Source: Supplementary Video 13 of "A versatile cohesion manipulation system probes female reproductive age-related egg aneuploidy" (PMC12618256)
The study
The authors engineered mice whose REC8, a meiotic cohesin subunit, carries a FKBP12 F36V-mClover3 tag, so that it can be degraded in live oocytes and eggs by the compound dTAG-13 or by antibody-based TRIM-Away. They use this to study chromosome cohesion and egg aneuploidy in reproductive ageing.

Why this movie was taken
It is the control in a four-condition experiment combining DMSO or dTAG-13 with TRIM-Away using control IgG or an antibody against the centromere protein CENP-A. This metaphase II-arrested egg, from a REC8-FKBP12 F36V-mClover3 mouse and expressing TRIM21, received DMSO and was injected with control IgG. H2B-mScarlet (grey) marks the chromatids; no other marker is shown. Single panel, confocal live imaging at 37 °C, one time point every 6 min; the printed clock runs from 6 to 240 min, with 0 min being the start of imaging. Stacks covered about 40 µm in 1.5 µm steps; whether frames are projections is not stated. Scale bar 10 µm.

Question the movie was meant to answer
How are the chromatids arranged in a control egg, and does their arrangement or spread in space change over about four hours?

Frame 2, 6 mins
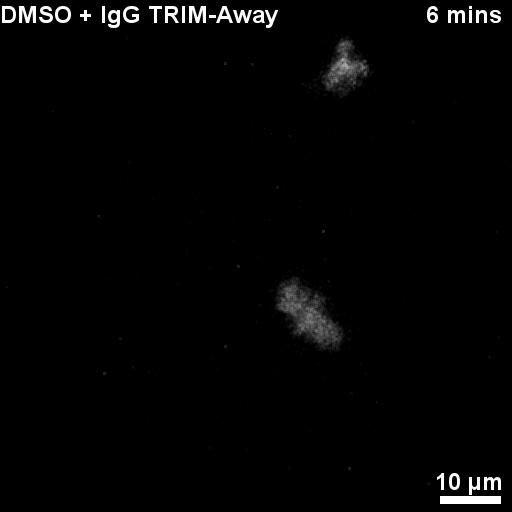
The egg is holding its chromosomes at metaphase II, waiting for a fertilisation signal. A normal mouse egg at this stage has 20 chromosomes, each a pair of sister chromatids joined near their centromeres by REC8 cohesin. Spindle microtubules pull sister kinetochores toward opposite poles while cohesin resists, and that balance keeps the pairs aligned at the spindle equator. In mouse eggs generally, EMI2 restrains the APC/C, so separase stays inactive and REC8 is not cleaved until fertilisation.

The experiment tests what happens when cohesion, the centromere protein CENP-A, or both are removed. Here DMSO should leave tagged REC8 intact, and TRIM21 has only control IgG to act on, so this egg gives the baseline for chromatid position and spread.

At 6 min, H2B-mScarlet shows the chromatids gathered into one compact bar about 14 µm long and 6 µm wide, as expected for a metaphase plate seen roughly edge-on, with no chromatids clearly scattered away from it. Individual sisters cannot be resolved, so intact cohesion is inferred from the alignment. The separate, irregular chromatin mass some 40 µm away is probably the first polar body's, left from meiosis I, although no membrane marker confirms this.

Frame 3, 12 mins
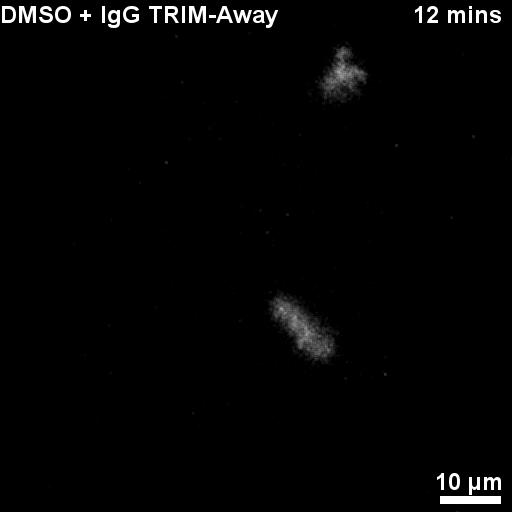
The egg remains arrested, with its chromosomes still held together at the spindle equator. The H2B-mScarlet bar is still about 14 µm long and unsplit, with no chromatids clearly detached, so there is no sign of anaphase or of sisters scattering. This fits REC8 cohesion still resisting the spindle's pull, although six minutes is too short to test how well it lasts.

The plate looks slightly narrower and more even, about 5 µm across instead of 6. Chromosomes may have settled closer to the equator through small kinetochore-driven adjustments, but a slight tilt of the spindle or a change in focus would look the same, so one time point cannot establish tightening.

The plate has shifted by about 2.5 µm, and the presumed polar body chromatin by about 1 µm in a similar direction. Much of this is probably movement of the whole egg, perhaps with a little spindle movement or rotation, rather than chromosome segregation.

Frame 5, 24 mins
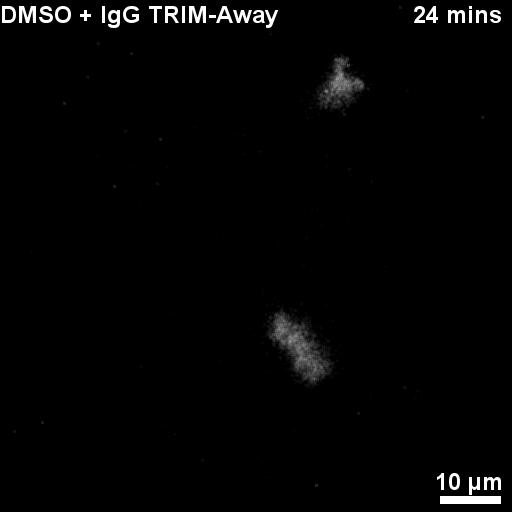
The egg is still holding its chromatids as one aligned group at the spindle equator, with no anaphase or scattering. At 24 min the H2B-mScarlet plate is still about 14 µm long and unsplit, which fits sister kinetochores remaining under opposing pulls with REC8 cohesion intact. Its edges look softer and its width has crept up to about 5.5 µm, so only part of the slight narrowing noted at 12 min has reversed. Fluctuation this small could come from minor chromosome oscillations or a changing view of a tilted plate.

The plate has moved about 3 µm, mostly after 18 min, and its long axis has turned by several degrees. The presumed polar body chromatin moved nearly 2 µm in a similar direction and kept its shape, so much of the shift is probably whole-egg movement. The remaining difference could reflect whole-egg rotation or the spindle drifting and turning with its chromosomes; without a spindle or cortex marker these cannot be separated.

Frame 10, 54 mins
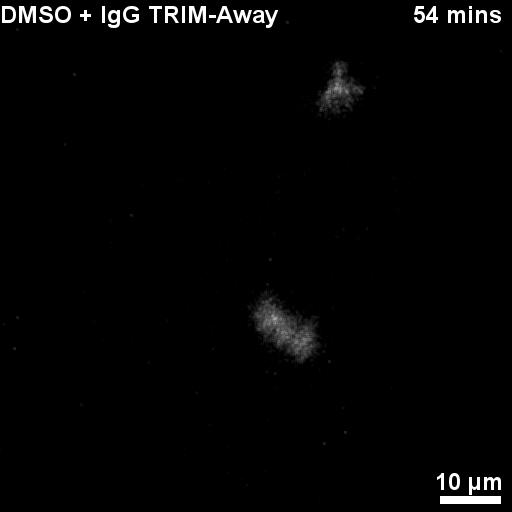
The egg remains arrested at metaphase II, and its chromosomes still travel as a single group. Through 54 min the H2B-mScarlet plate stays about 13–14 µm long, with no separating halves and no chromatids clearly left behind. That continuity through nearly an hour fits REC8 cohesion still balancing the spindle's pull.

The plate turns by roughly 10° and moves about 4 µm, in small unequal steps, ending nearer the presumed polar body chromatin, which shifts less than 1 µm and roughly the opposite way. Simple drift of the whole egg, favoured earlier, therefore cannot explain this movement. The spindle has probably carried the chromosomes with it, perhaps through actin-driven cytoplasmic flow or cortical forces known to position meiotic spindles in mouse eggs, but egg rotation or movement of the polar body remains possible.

At 54 min the plate looks slightly bent and broader at one end. A few chromosomes may sit off the equator, or the plate may be tilted; one time point does not show lasting spread.

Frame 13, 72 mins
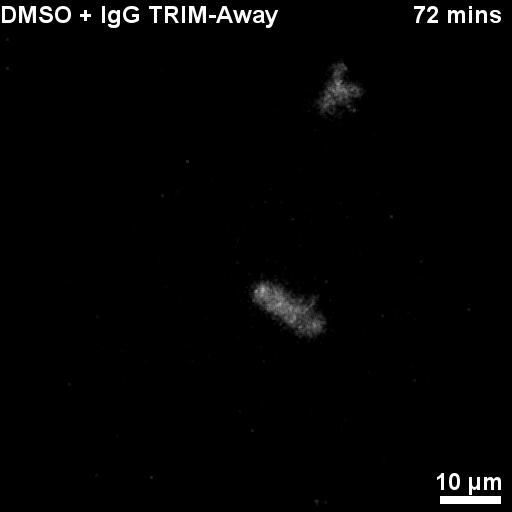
The egg stays arrested, with its sister chromatids still held as one metaphase group while that group moves inside the cell. By 72 min the plate is about 4 µm closer to the presumed polar body chromatin, mostly before 66 min, and then turns, for a net change of just under 10°. The polar body chromatin keeps its position and orientation, so neither its own movement nor rotation of egg and polar body as one unit explains the approach. The spindle is probably moving and pivoting with its chromosomes attached, though the egg might instead be turning beneath a polar body held in place, and neither spindle nor cortex is marked.

The H2B-mScarlet plate remains about 13–14 µm long but is now narrower, about 5 µm, and straighter, so the bending and broadening at 54 min were not the start of scattering. A small spur remains on the polar-body-facing side, perhaps a chromosome arm or slightly off-equator pair; it stays attached. Opposing pulls may have realigned chromosomes, or the turning spindle may simply present its plate more edge-on. Either fits intact cohesion.

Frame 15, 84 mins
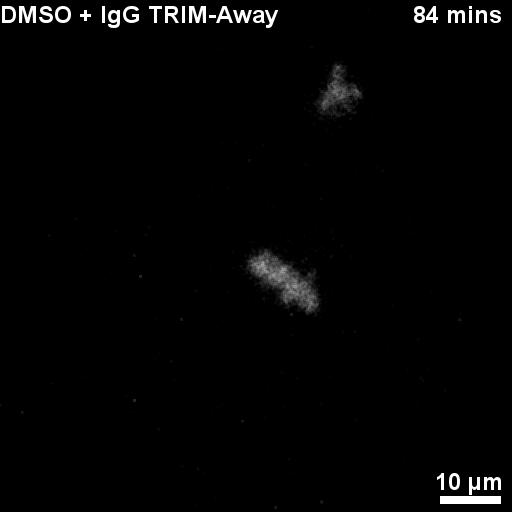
The egg stays arrested at metaphase II while its chromosomes continue moving as one group toward the presumed polar body chromatin. The plate closes another 4–5 µm of the gap, leaving about 32 µm, and nearly all of this comes after 78 min. The polar body chromatin barely moves. The shift is oblique to the plate, with a large component along its length. Kinetochores sliding along the spindle axis would not give that, so it strengthens the case that the whole spindle is being carried, probably by cytoplasmic flow or cortical forces. Some egg rotation remains possible.

During this faster step the H2B-mScarlet plate stays about 14 µm long and unsplit, as expected if REC8 cohesion is intact. The polar-body-facing spur looks more distinct at 78 min, then shorter at 84 min, when a small bulge appears on the opposite face. These may be chromosome arms or pairs making small excursions around the equator, or a slight change in viewing angle; no chromatid detaches.

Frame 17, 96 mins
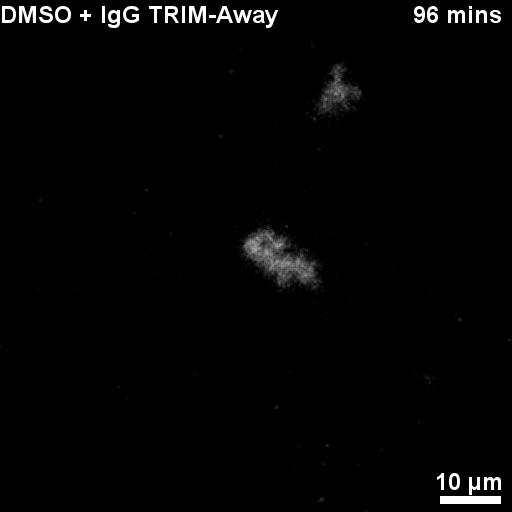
The egg remains at metaphase II, and its chromosome group is still being carried toward the presumed polar body chromatin. The gap closes steadily by about 3 µm, to roughly 29 µm, while the plate turns only about 5°. The polar body chromatin stays in place, so spindle transport remains the likeliest cause. The group's H2B-mScarlet signal has also risen by about a third since 78 min while the polar body's has not, so the group is probably moving in depth or tilting as well.

The plate now changes outline more than before. One end flares into a wedge at 90 min; by 96 min that end encloses a dimmer centre, and a notch indents the polar-body-facing side. The group is about 6–7 µm wide but still about 14 µm long and connected. In mouse metaphase II spindles the chromosomes sit spaced apart across the equatorial plane (PMC11423871). If here they form a ring around the spindle axis, the turning spindle has probably tilted and exposed part of it; a shallower position would also make such gaps easier to see. Some pairs could instead have moved off the equator. Neither resembles anaphase, and no chromatid detaches, so cohesion failure is not indicated; renewed narrowing would favour tilt or realignment over lasting spread.

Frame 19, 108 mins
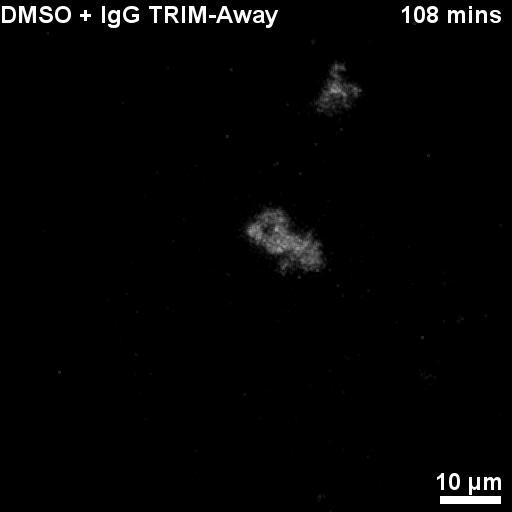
The egg remains at metaphase II, and its chromosome group is now opening into a looser, more uneven outline while still moving as one. The loop at one end persists: at 102 min its polar-body-facing side bulges out, and by 108 min chromatin encloses a clear dim centre, making that end about 7–8 µm wide. Two short projections stand out from the opposite face at 102 min. By 108 min one remains as a faint spur close to the plate, and the other has merged with the main mass.

The expected narrowing has not come. A persistent hollow fits a tilted metaphase ring, but uniform tilt should not open only one end, so some pairs or arms have probably shifted locally too. Nothing resembles anaphase and no chromatid clearly detaches, so cohesion loss is not indicated, although sisters remain unresolved.

The group moves about 3 µm closer to the stationary presumed polar body chromatin, to roughly 26 µm, mostly after 102 min and with little turning, consistent with continuing spindle transport.

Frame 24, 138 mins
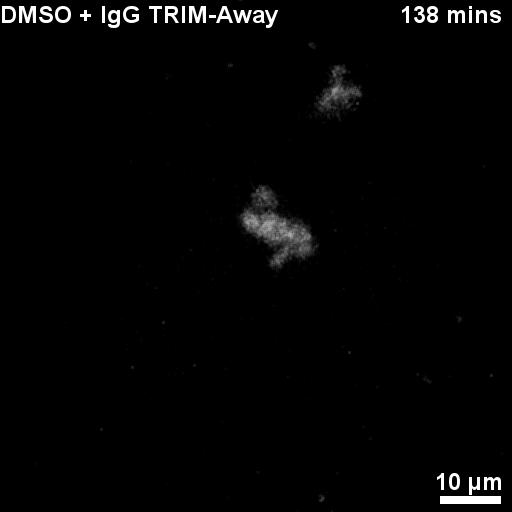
The egg is still arrested at metaphase II, but a few chromosomes have probably moved off the spindle equator. The loop seen at 108 min has opened into a lobe about 4 µm across on the polar-body-facing side. It stands out at 114 min, merges with the plate again around 126 min, then by 132 min is nearly set apart by a dim gap that is still narrow at 138 min. The lobe then carries about a tenth of the group's H2B-mScarlet signal, roughly what two of the 20 chromosomes would give. From the opposite face, near the other end, a spur re-emerges by 126 min and persists.

This favours local displacement over the tilted ring I preferred at 96 min. The central plate stays about 13 µm long and unsplit, so this is not anaphase. Pairs making poleward excursions on unbalanced kinetochore pulls could explain it. Separated sisters cannot be excluded, since neither sisters nor kinetochores are resolved; REC8 loss is therefore unproven.

The approach to the presumed polar body chromatin stalls until 132 min, then resumes by nearly 2 µm in the last step. Meanwhile the plate turns by about 20° and largely back, so the spindle is probably still mobile but is swinging more than travelling.

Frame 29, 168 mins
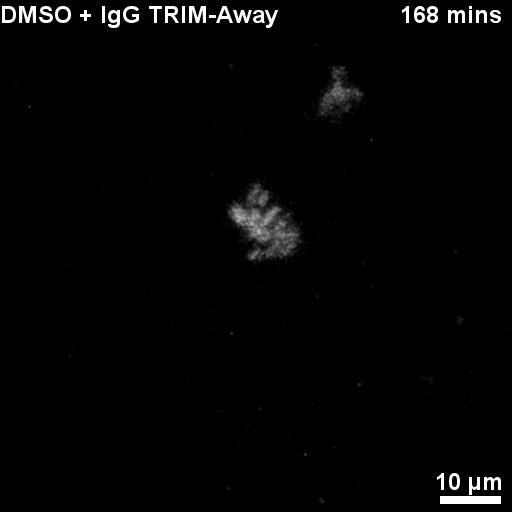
The egg shows no anaphase, but its chromosomes now occupy a broader, looser group. Between 138 and 144 min the compact plate broadens along most of its length, from about 6 µm to 8–9 µm across, and stays broad to 168 min while remaining about 13 µm long. H2B-mScarlet is more evenly spread, with rod-like strands, probably chromosomes or their arms, running across the group and dim gaps between them.

The lobe merges with the group at 144 min and is partly set apart again by 162 min, so the 138 min emphasis on a few displaced chromosomes was too narrow. A spindle tilting to show its plate more face-on could explain the rapid, whole-group change; loosened alignment, with pairs spreading along the spindle, could too. Loss of cohesion in some pairs cannot be excluded, but two receding sets never form and no chromatid clearly escapes.

The group shifts about 2 µm sideways without approaching the presumed polar body chromatin, so the earlier directed transport has stopped.

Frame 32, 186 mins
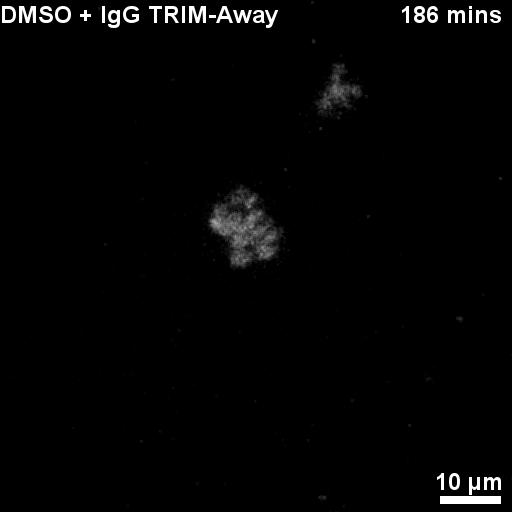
The egg is still not in anaphase, and its chromosomes remain one broad group that is becoming rounder and more open. At 174 min a dense oblique band still crosses the group, with the lobe and opposite spur projecting from it. By 180 min the lobe has rejoined the main mass, and by 186 min the spur has too. Chromatin then encircles a dim centre at one end, and the band has given way to a more even H2B-mScarlet signal across about 13 by 9–10 µm.

Thinning of the dense band as a hollow appears is what a metaphase ring turning face-on would produce, so spindle tilt regains weight over the local displacement I favoured at 138 min. Pairs loosening around the equator could still contribute. No chromatid clearly escapes, but cohesion cannot be read directly.

The group shifts about 3 µm, nearly all after 180 min, ending roughly 2 µm farther from the stationary presumed polar body chromatin. Spindle transport has probably resumed in a new direction, although egg rotation remains possible.

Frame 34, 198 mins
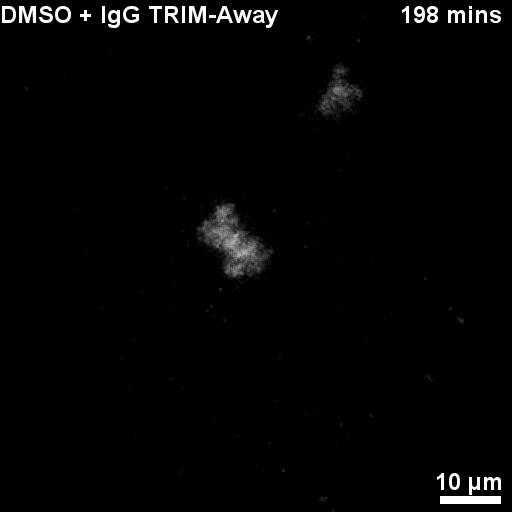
The egg remains without anaphase, and its open chromosome group has drawn back into a narrower plate. By 192 min the hollow has closed and a dense band again crosses the group. By 198 min H2B-mScarlet shows a bow-tie about 13 µm long, with a bright waist 4–5 µm across and flared ends 7–8 µm wide.

This reversal within 6–12 min supports spindle tilt as a major cause of the earlier broadening: a metaphase ring turning back toward edge-on would lose its hollow and regain a dense band. Pairs realigning at the equator could contribute. Tilt alone does not readily explain flared ends, so peripheral pairs or their arms probably still spread off the equator. The waist is bright and continuous and the group has not lengthened, so the two ends are not separating sets.

The group moves another 3 µm or so, slowing after 192 min, and ends about 30 µm from the stationary presumed polar body chromatin. This sustains the reversal noted at 186 min and fits continued spindle transport, although egg rotation remains possible.

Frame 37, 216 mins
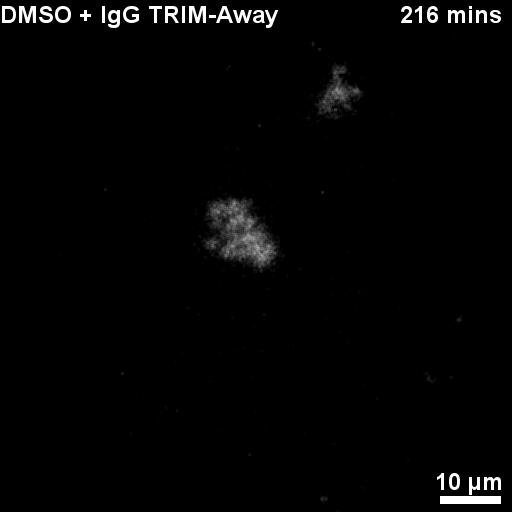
The egg remains without anaphase, while its chromosome group tightens further and then opens again. By 204 min the flared ends have drawn in to about 6–7 µm around a dense waist, but by 210 min the group is 8–9 µm across. It broadens slightly more by 216 min while staying about 13–14 µm long.

This second opening, again within one 6-min step, fits the metaphase ring swinging between edge-on and more face-on views as its spindle rocks. The long axis also turns roughly 15° and back. At 216 min, however, H2B-mScarlet is uneven: a notch indents the side away from the presumed polar body, next to a small attached clump. A few pairs or arms have therefore probably shifted locally as well. No chromatid clearly escapes and no receding sets form, so cohesion failure is not indicated, though sisters remain unresolved.

The group barely moves until 210 min, then shifts nearly 2 µm toward the stationary polar body chromatin, to about 28 µm. The retreat seen at 198 min was therefore not sustained; the spindle probably wanders rather than following one course.

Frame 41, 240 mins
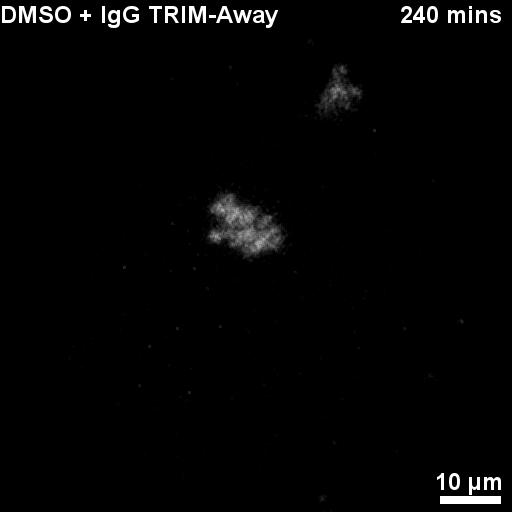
The egg ends the four hours without anaphase, but one small piece of chromatin briefly stands apart from the plate. The clump noted at 216 min sharpens by 222 min, and by 228 min a dim gap of 1–2 µm separates it as the main group narrows to about 7 µm. At 234 min the gap is smaller, and by 240 min the clump rejoins the group.

Tilt explains this poorly, so at least some of the looseness is real displacement, though a link outside the imaged depth could be missed. The clump carries about 6% of the group's H2B-mScarlet signal, close to the 5% expected of one sister pair, although overlap in the denser plate inflates that share. It is therefore probably one misaligned chromosome drawn back. Return alone does not prove that REC8 holds it: in mouse eggs with partly degraded REC8, about 62% of misaligned single chromatids were also brought back to the equator (PMC9858517). A single chromatid cannot be excluded.

Overall, the compact 14 by 6 µm plate has become an uneven group of about 13–14 by 8 µm, fluctuating without lasting dispersal. The group has wandered about 14 µm closer to the presumed polar body chromatin, now roughly 27 µm away.

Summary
In a metaphase II egg, spindle microtubules pull sister kinetochores toward opposite poles while REC8 cohesin, known to hold sisters together, resists. The chromosomes stay balanced at the spindle equator until fertilisation triggers anaphase. In this control, H2B-mScarlet shows a compact plate of about 14 by 6 µm at 6 min, and two receding sets never form through 240 min.

Between 54 and 108 min the chromosomes travel as a group from about 40 to 26 µm from the presumed polar body chromatin, which stays almost still, so their spindle is probably moving. The plate loosens from about 90–96 min. It opens around a dim centre at 108 min, and by 132 min a lobe with about a tenth of the H2B signal is nearly set apart. The group broadens to 8–9 µm at 144 min, becomes round and hollow by 186 min, and narrows to a bow-tie at 198 min. A clump stands apart at 228 min and rejoins by 240 min. Spindle tilt probably explains much of the rapid widening and narrowing, with local chromosome displacement adding to it.

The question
The chromatids form one aligned metaphase group, most clearly at 6 min. Their arrangement does change: by 240 min the group is uneven, about 13–14 by 8 µm, with a notch and a projecting clump. Its length hardly grows, its width fluctuates, and no chromatid scatters for good, so there is loosening without dispersal.

The movie answers this partly. Frames at 6, 108, 186 and 240 min show the group persisting while its outline changes; 228 min shows the brief exception. Without a spindle or kinetochore marker, tilt cannot be separated from true spread, and sisters cannot be resolved, so intact cohesion is inferred. One egg cannot establish the normal range, but another DMSO control egg in the same study also has pieces that stand off the plate and return, whereas in the dTAG-13 plus anti-CENP-A egg several pieces lie far from the plate at the end.

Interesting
The chromosome group moves about 14 µm relative to the polar body chromatin between 54 and 108 min, then wanders. In other work the metaphase II spindle is actively kept near and parallel to the cortex, dependent on actin (PMC8448345). Cytoplasmic flow or weakened cortical anchoring could carry it, or the egg could turn beneath a stationary polar body. I am confident of the relative movement but unsure of the cause. Labelled tubulin and cortical actin, with actin or Arp2/3 inhibitors, would test it.

The plate starts to open during this transport and does not regain its initial evenness. Its H2B-mScarlet signal also rises by about a third from 78 to 96 min while the polar body's does not, so a change in depth or tilt may have made existing gaps easier to see. Alternatively, moving or turning may disturb alignment, or both may reflect spindle deterioration from injection, imaging or time in culture. Confidence in a causal link is low. Full three-dimensional tracking with spindle and kinetochore markers, in eggs spared antibody injection and less illuminated, would separate these.

The clump that stands apart at 228 min and returns carries about 6% of the group's H2B signal, nearer to one sister pair than to one chromatid, but overlap in the plate makes this rough. Return does not settle it, because single chromatids also realign often when REC8 is partly lost (PMC9858517). The excursion is fairly clear, its identity is not. Kinetochore labelling, following its kinetochores live and counting them in a chromosome spread afterwards, would show which.

